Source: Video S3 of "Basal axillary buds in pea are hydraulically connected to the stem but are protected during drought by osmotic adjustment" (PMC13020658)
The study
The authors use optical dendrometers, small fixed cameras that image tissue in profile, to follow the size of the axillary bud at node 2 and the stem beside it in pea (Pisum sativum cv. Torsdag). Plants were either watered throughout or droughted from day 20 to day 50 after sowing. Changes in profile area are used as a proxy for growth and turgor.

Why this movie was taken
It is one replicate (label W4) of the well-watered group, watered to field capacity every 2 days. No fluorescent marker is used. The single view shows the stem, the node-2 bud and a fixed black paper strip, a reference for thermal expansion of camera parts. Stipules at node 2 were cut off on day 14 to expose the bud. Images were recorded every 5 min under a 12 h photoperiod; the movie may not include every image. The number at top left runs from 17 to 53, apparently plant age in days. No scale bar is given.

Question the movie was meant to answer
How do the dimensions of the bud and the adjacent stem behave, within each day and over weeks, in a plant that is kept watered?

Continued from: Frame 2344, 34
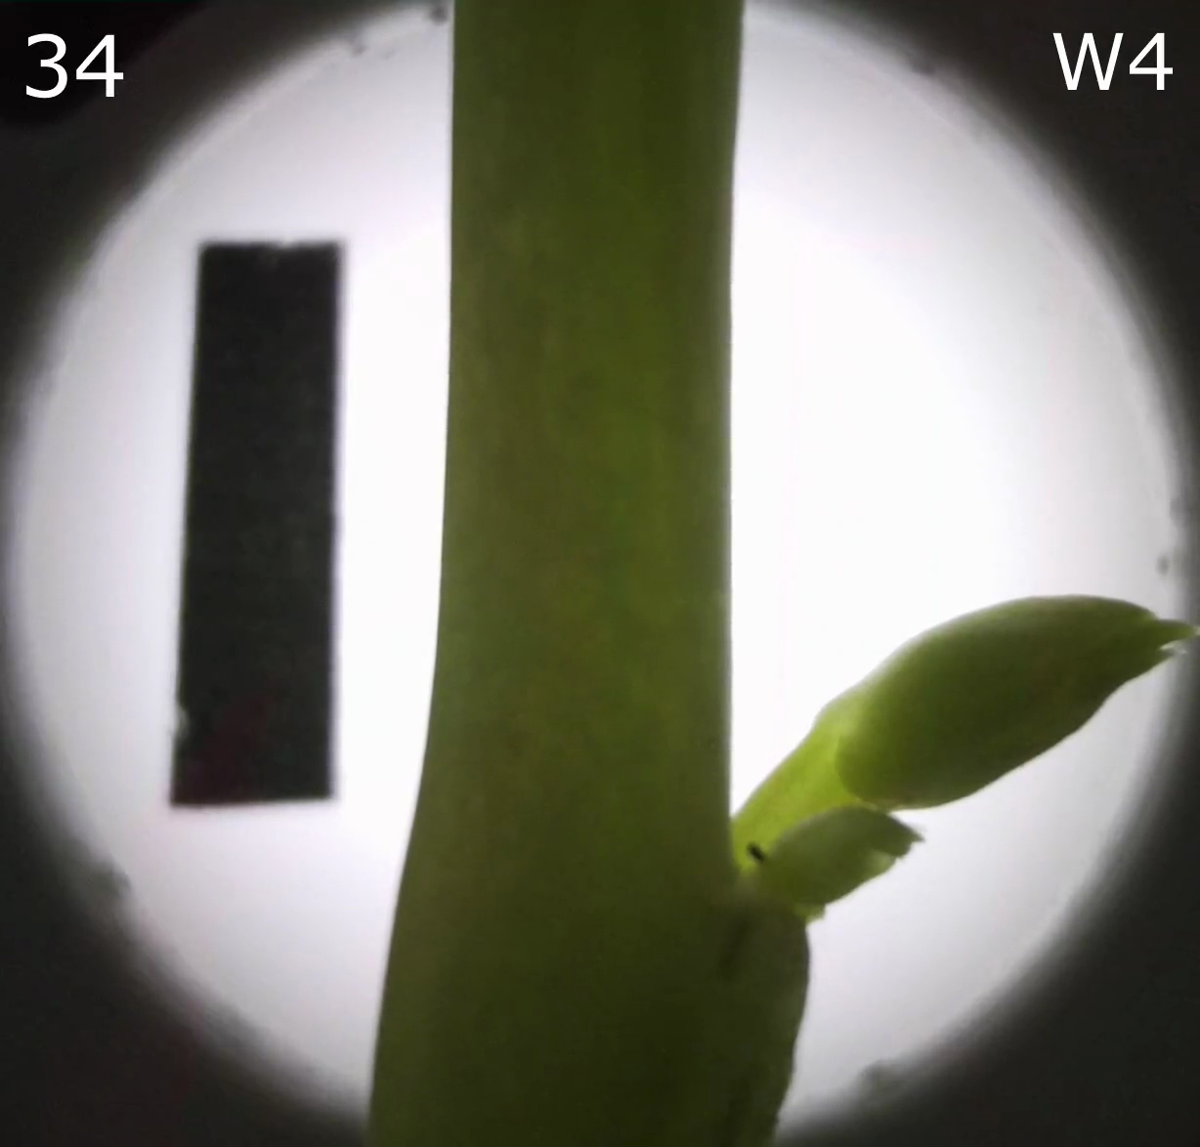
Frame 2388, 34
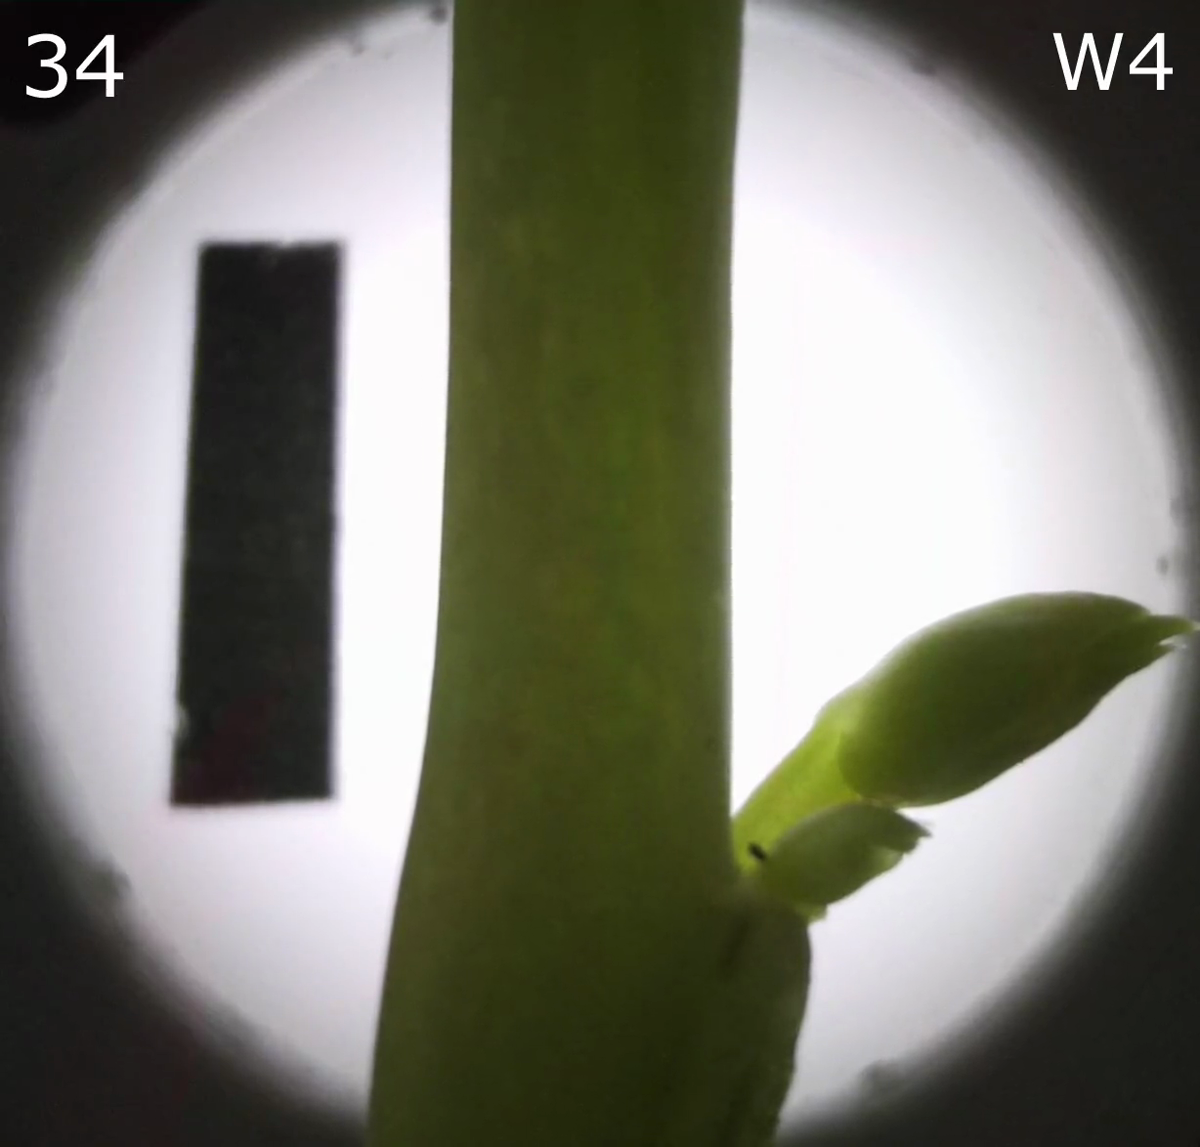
The small organ beneath the bud is still growing, while the main bud and stem hold nearly constant size. Over this short part of day 34 the lower organ's ragged tip advances gradually, adding perhaps 3–4% to its length. Its steady direction makes growth more likely than sway, and weakly supports the reading of an accessory bud rather than a cut remnant, though a slight turn of the node could add to the profile.

The main bud rises very slightly as its stalk extends by at most a trace. Any gain in its total length is hidden because its tip is at the edge of the view. The stem's width stays within about one percent, so neither organ shows a clear contraction or refilling. Both remain smooth and plump, consistent with maintained turgor. Unequal change beside a stable stem suggests that wall yielding or growth signals differ locally, probably more than water supply does.

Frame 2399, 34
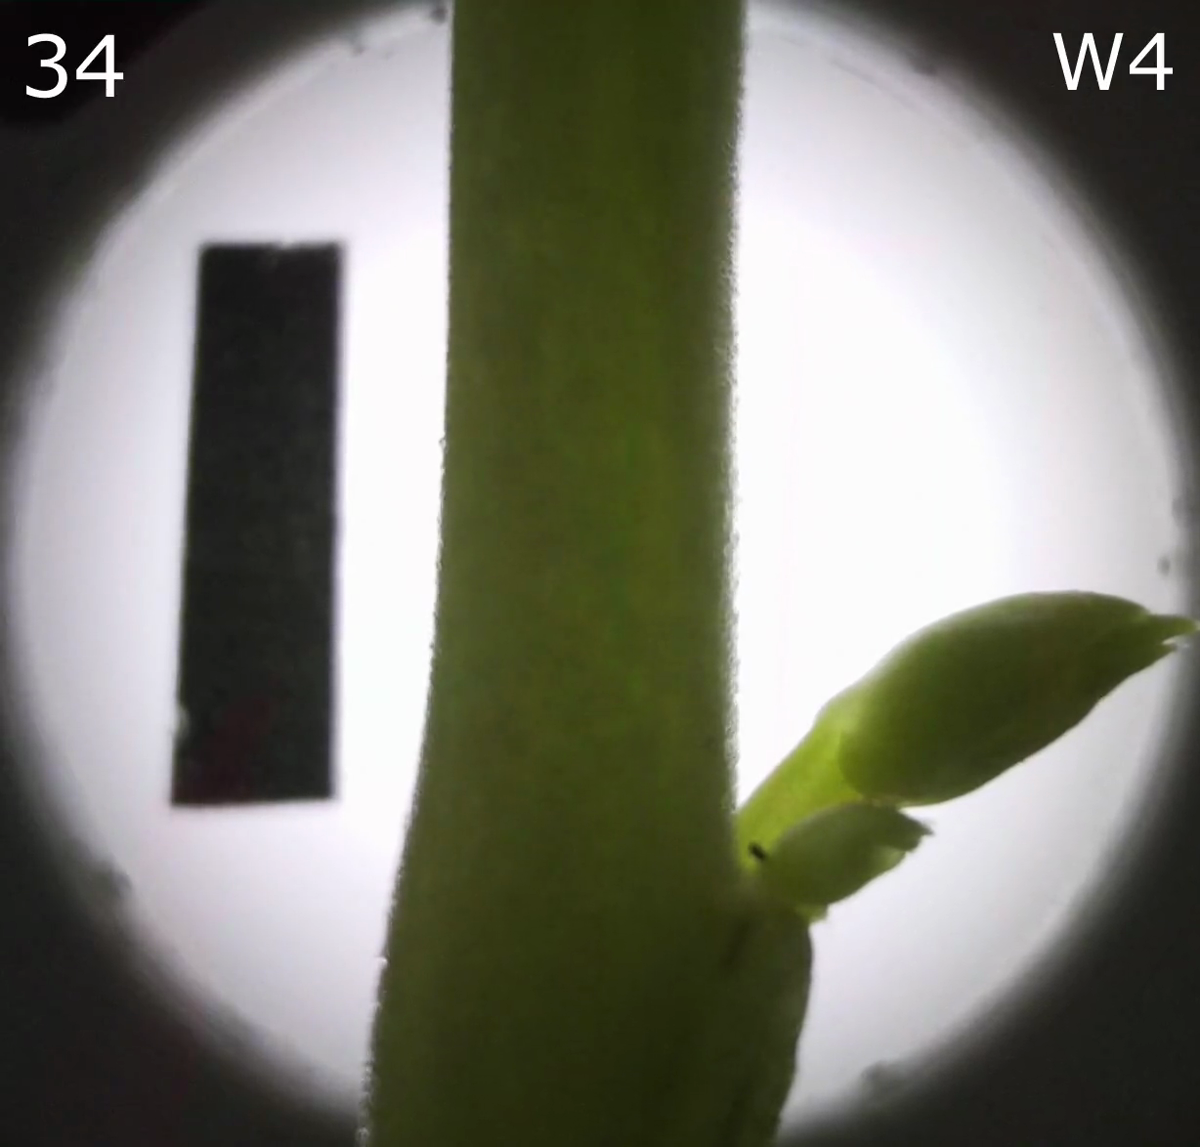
The stem surface abruptly acquires a fine, beaded coating along both flanks during day 34, while the bud and the lower organ stay smooth and hold their size. The beads are probably water droplets. Condensation is the simplest explanation: a bulky stem warms more slowly than a small bud, so it could stay below the dew point as humid air warms. The waxy cuticle typical of pea would hold that water as separate beads. Sap forced out by root pressure, or blistering of overfilled epidermal cells, could also roughen the outline. These frames cannot distinguish them, but rapid drying without scars would favour surface water.

The stem's profile broadens by only about 1–2%, with the coating itself forming the new edge, so this should not be read as growth or refilling. The unchanged bud shows no matching turgor rise. Surface wetness can therefore inflate the stem's apparent area without any change in its tissue.

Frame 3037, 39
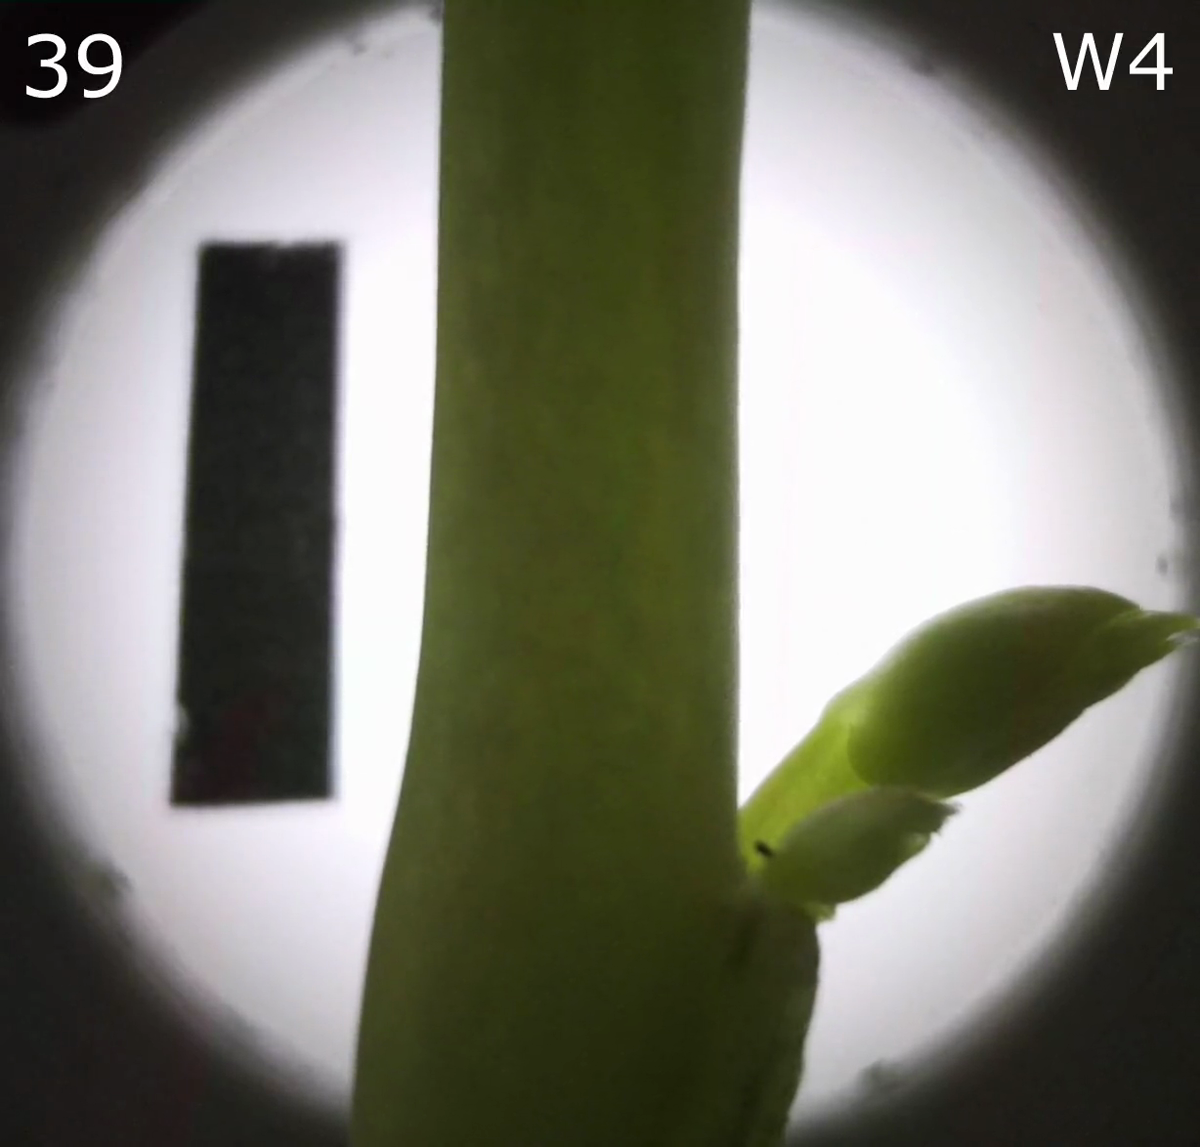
The main bud returns to near-arrest while the stem and the small organ beneath it keep growing, so the three tissues are again on separate schedules. The stem thickens gradually by about 6–7% from day 34 to 39 beside a nearly unchanged strip, with each day's gain falling mainly in the evening and night. The bud's swollen body keeps nearly the same breadth and its stalk lengthens only slightly; its tip remains at the edge of the view, so total length is uncertain. Its daytime shrinkage is now at most about half a percent, so it is losing little water while it is arrested.

The lower organ lengthens by roughly a tenth, mostly by day 36, then slows. This continued enlargement strengthens the accessory-bud reading, though some turning may contribute. With stem and bud both still plump, local growth signals or sugar supply probably limit the main bud more than water does.

The stem's beads dry within hours on day 34 and then return on most following mornings, clearly on days 35, 36 and 38 and faintly on day 37, each time clearing by about midday without scars. They appear just as the strip begins its daily widening, so shortly after the lights warm the air. That timing favours condensation on a stem still cool from the night over epidermal blistering or splashed water.

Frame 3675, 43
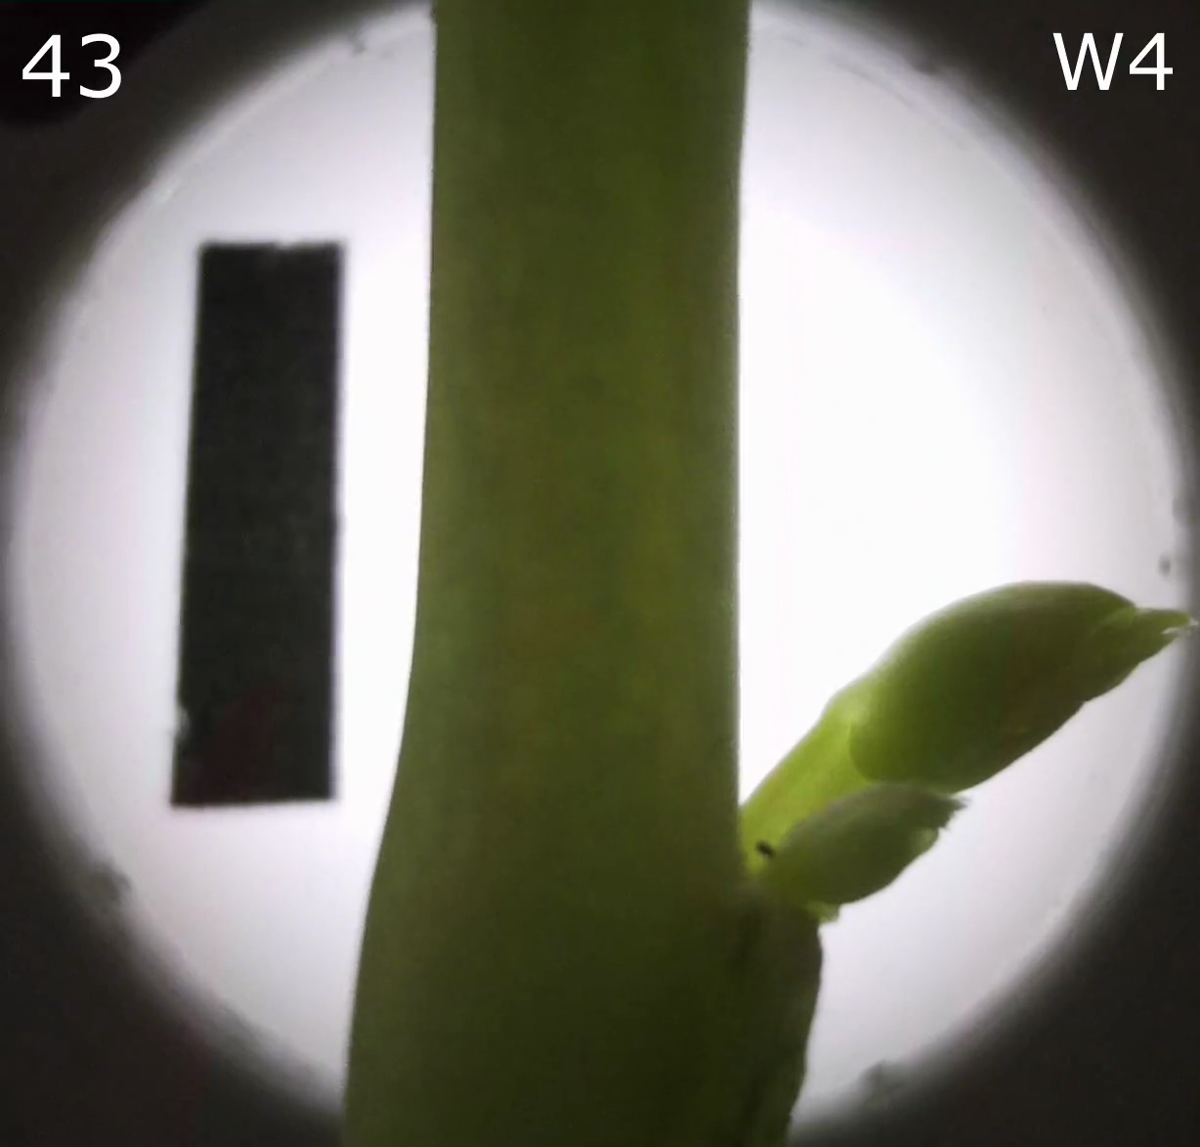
The shoot now spends its visible growth on girth at the stem, while both axillary organs come close to arrest. From day 39 to 43 the stem thickens gradually by about 3%, roughly half the previous interval's gain, beside a nearly unchanged strip. On top of this it still narrows by about 0.3–0.8% in the light and recovers at night. The main bud's stalk and swollen body hold their size to within 2–3%, and its finest leaf tip draws back just inside the view. That tip may be curling, drying or turning slightly, but the plump body argues against general water loss. The lower organ gains only a trace, so its growth has slowed too. Restraining signals or sugar competition remain likely limits on outgrowth, though not visible.

The stem's beaded coating comes back every morning from day 39 to day 43 and is gone by early afternoon, again without scars and with the bud smooth. Such a daily, lights-on rhythm does not match watering every second day. It strengthens the surface-water reading, probably condensation, though sap exuded after a night of root pressure remains possible. The temporary roughness is not counted as growth.

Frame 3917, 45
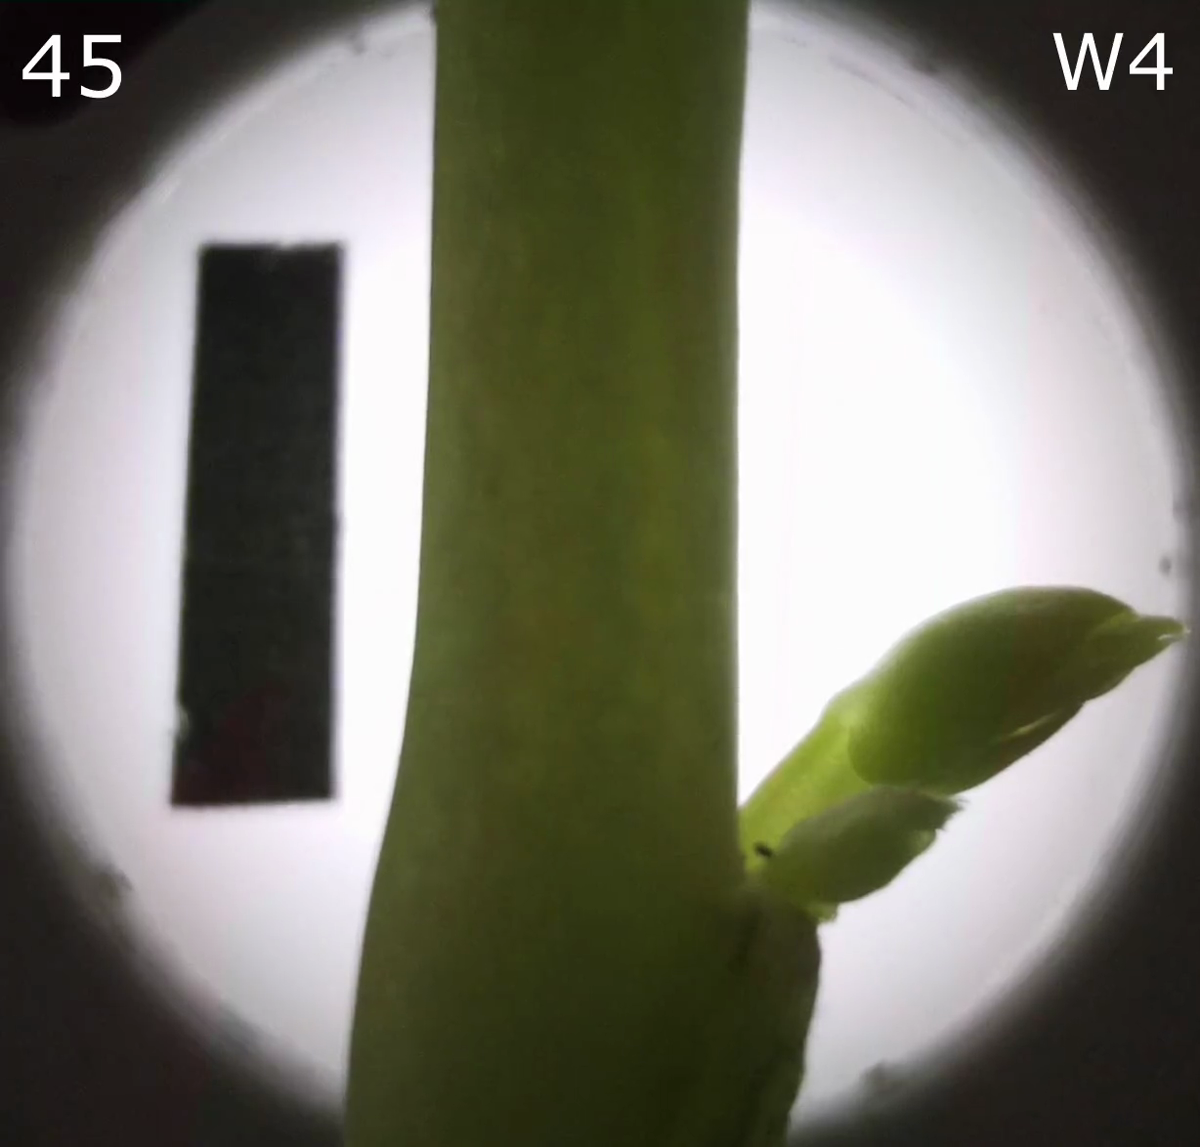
The whole node is now close to arrest in net growth: from day 43 to 45 the stem's night-time width stops increasing, and the lower organ and the main bud's stalk and swollen body also keep their size. The stem's gain has thus slowed further, perhaps as cambial activity or tissue expansion declines with age, although two days is short for judging so slow a process.

Daily water exchange becomes easier to see without growth to mask it. On days 44 and 45 the stem narrows by 0.6–0.8% and the bud's profile by nearly 2% toward midday, with the leaf tip dipping each time. Bud and stem therefore lose water in parallel when transpiration rises. The interval ends near such a low point, so its slight tip dip need not be lasting.

A narrow bright slit also appears along the bud's underside during day 44 and lengthens into day 45, probably where overlapping leaf or stipule margins separate and let light through. Shrinkage of the outer leaf, its drying or curling, or a small turn of the bud could each cause this. With no gain in bulk, it is not evidence of outgrowth. The stem's morning beads appear once more on day 44.

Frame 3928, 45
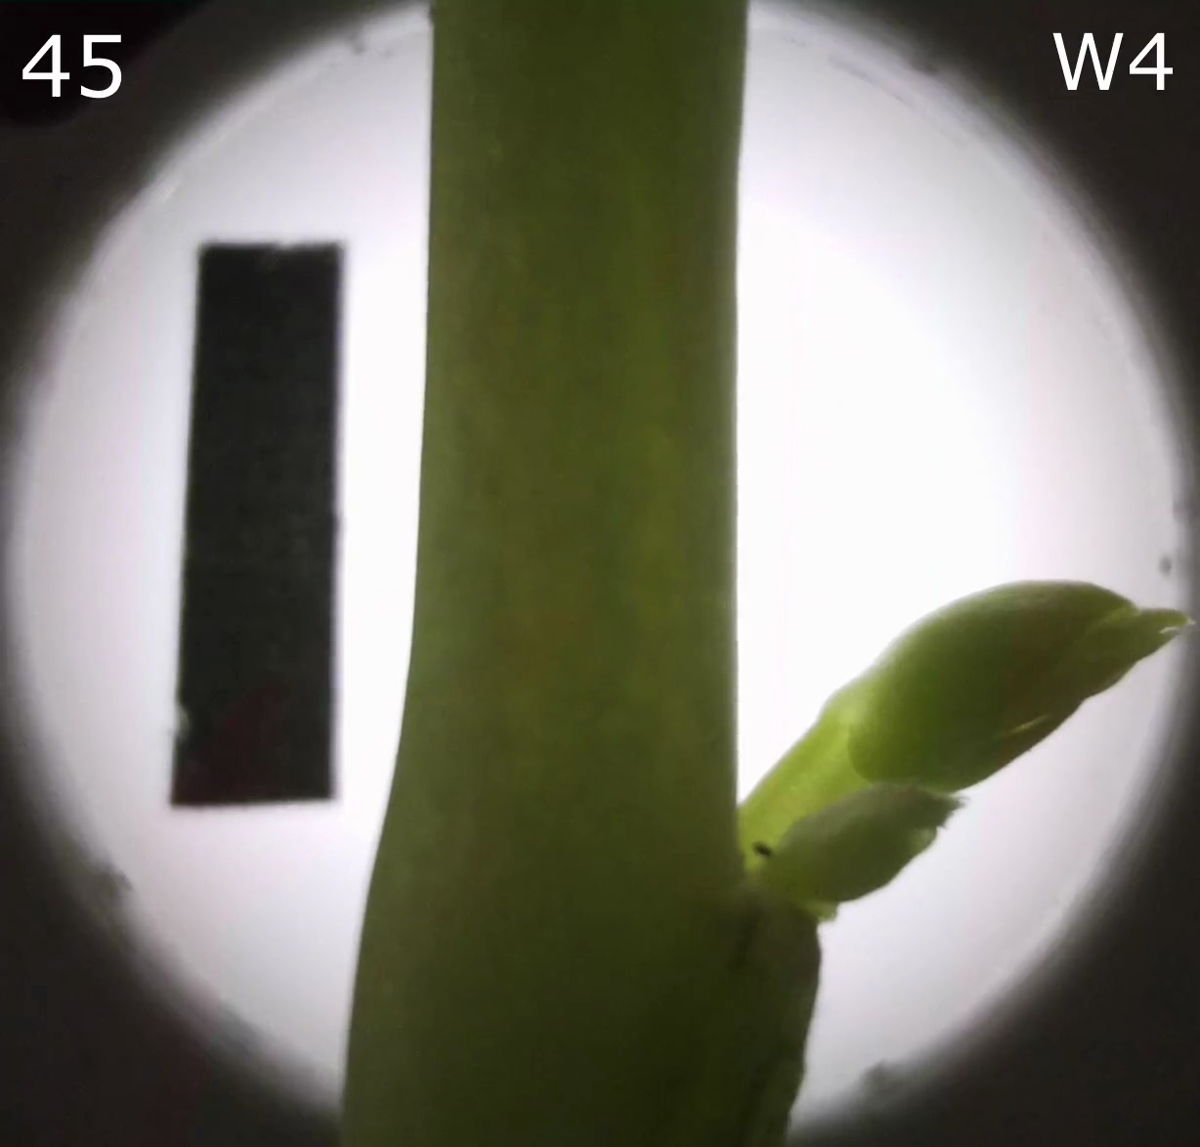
Bud and stem regain water together around midday on day 45. Within about two hours the stem widens by about 0.6%, back to its early-morning size, and the bud's profile grows by almost 2% as its outer end lifts and its leaf tip rises, undoing the dip of that morning. The stalk base stays in place, so the lift fits returning turgor stiffening the stalk and filling the leaves, not new growth.

On the preceding days recovery came only in the evening, when transpiration falls, whereas this one comes with the light period still running. A watering at this time is therefore a likely trigger, and the slight sideways shift of the shoot at the same moment fits the pot being handled, although neither is shown. A cloudier or more humid spell that slowed transpiration could do the same. The two organs respond within one sampling step of each other, so any delay between stem and bud is shorter than can be told here.

The slit along the bud's underside becomes slightly shorter as the leaves refill, which suits reversible movement of overlapping margins better than steady inner-leaf expansion. Nothing points to renewed outgrowth.

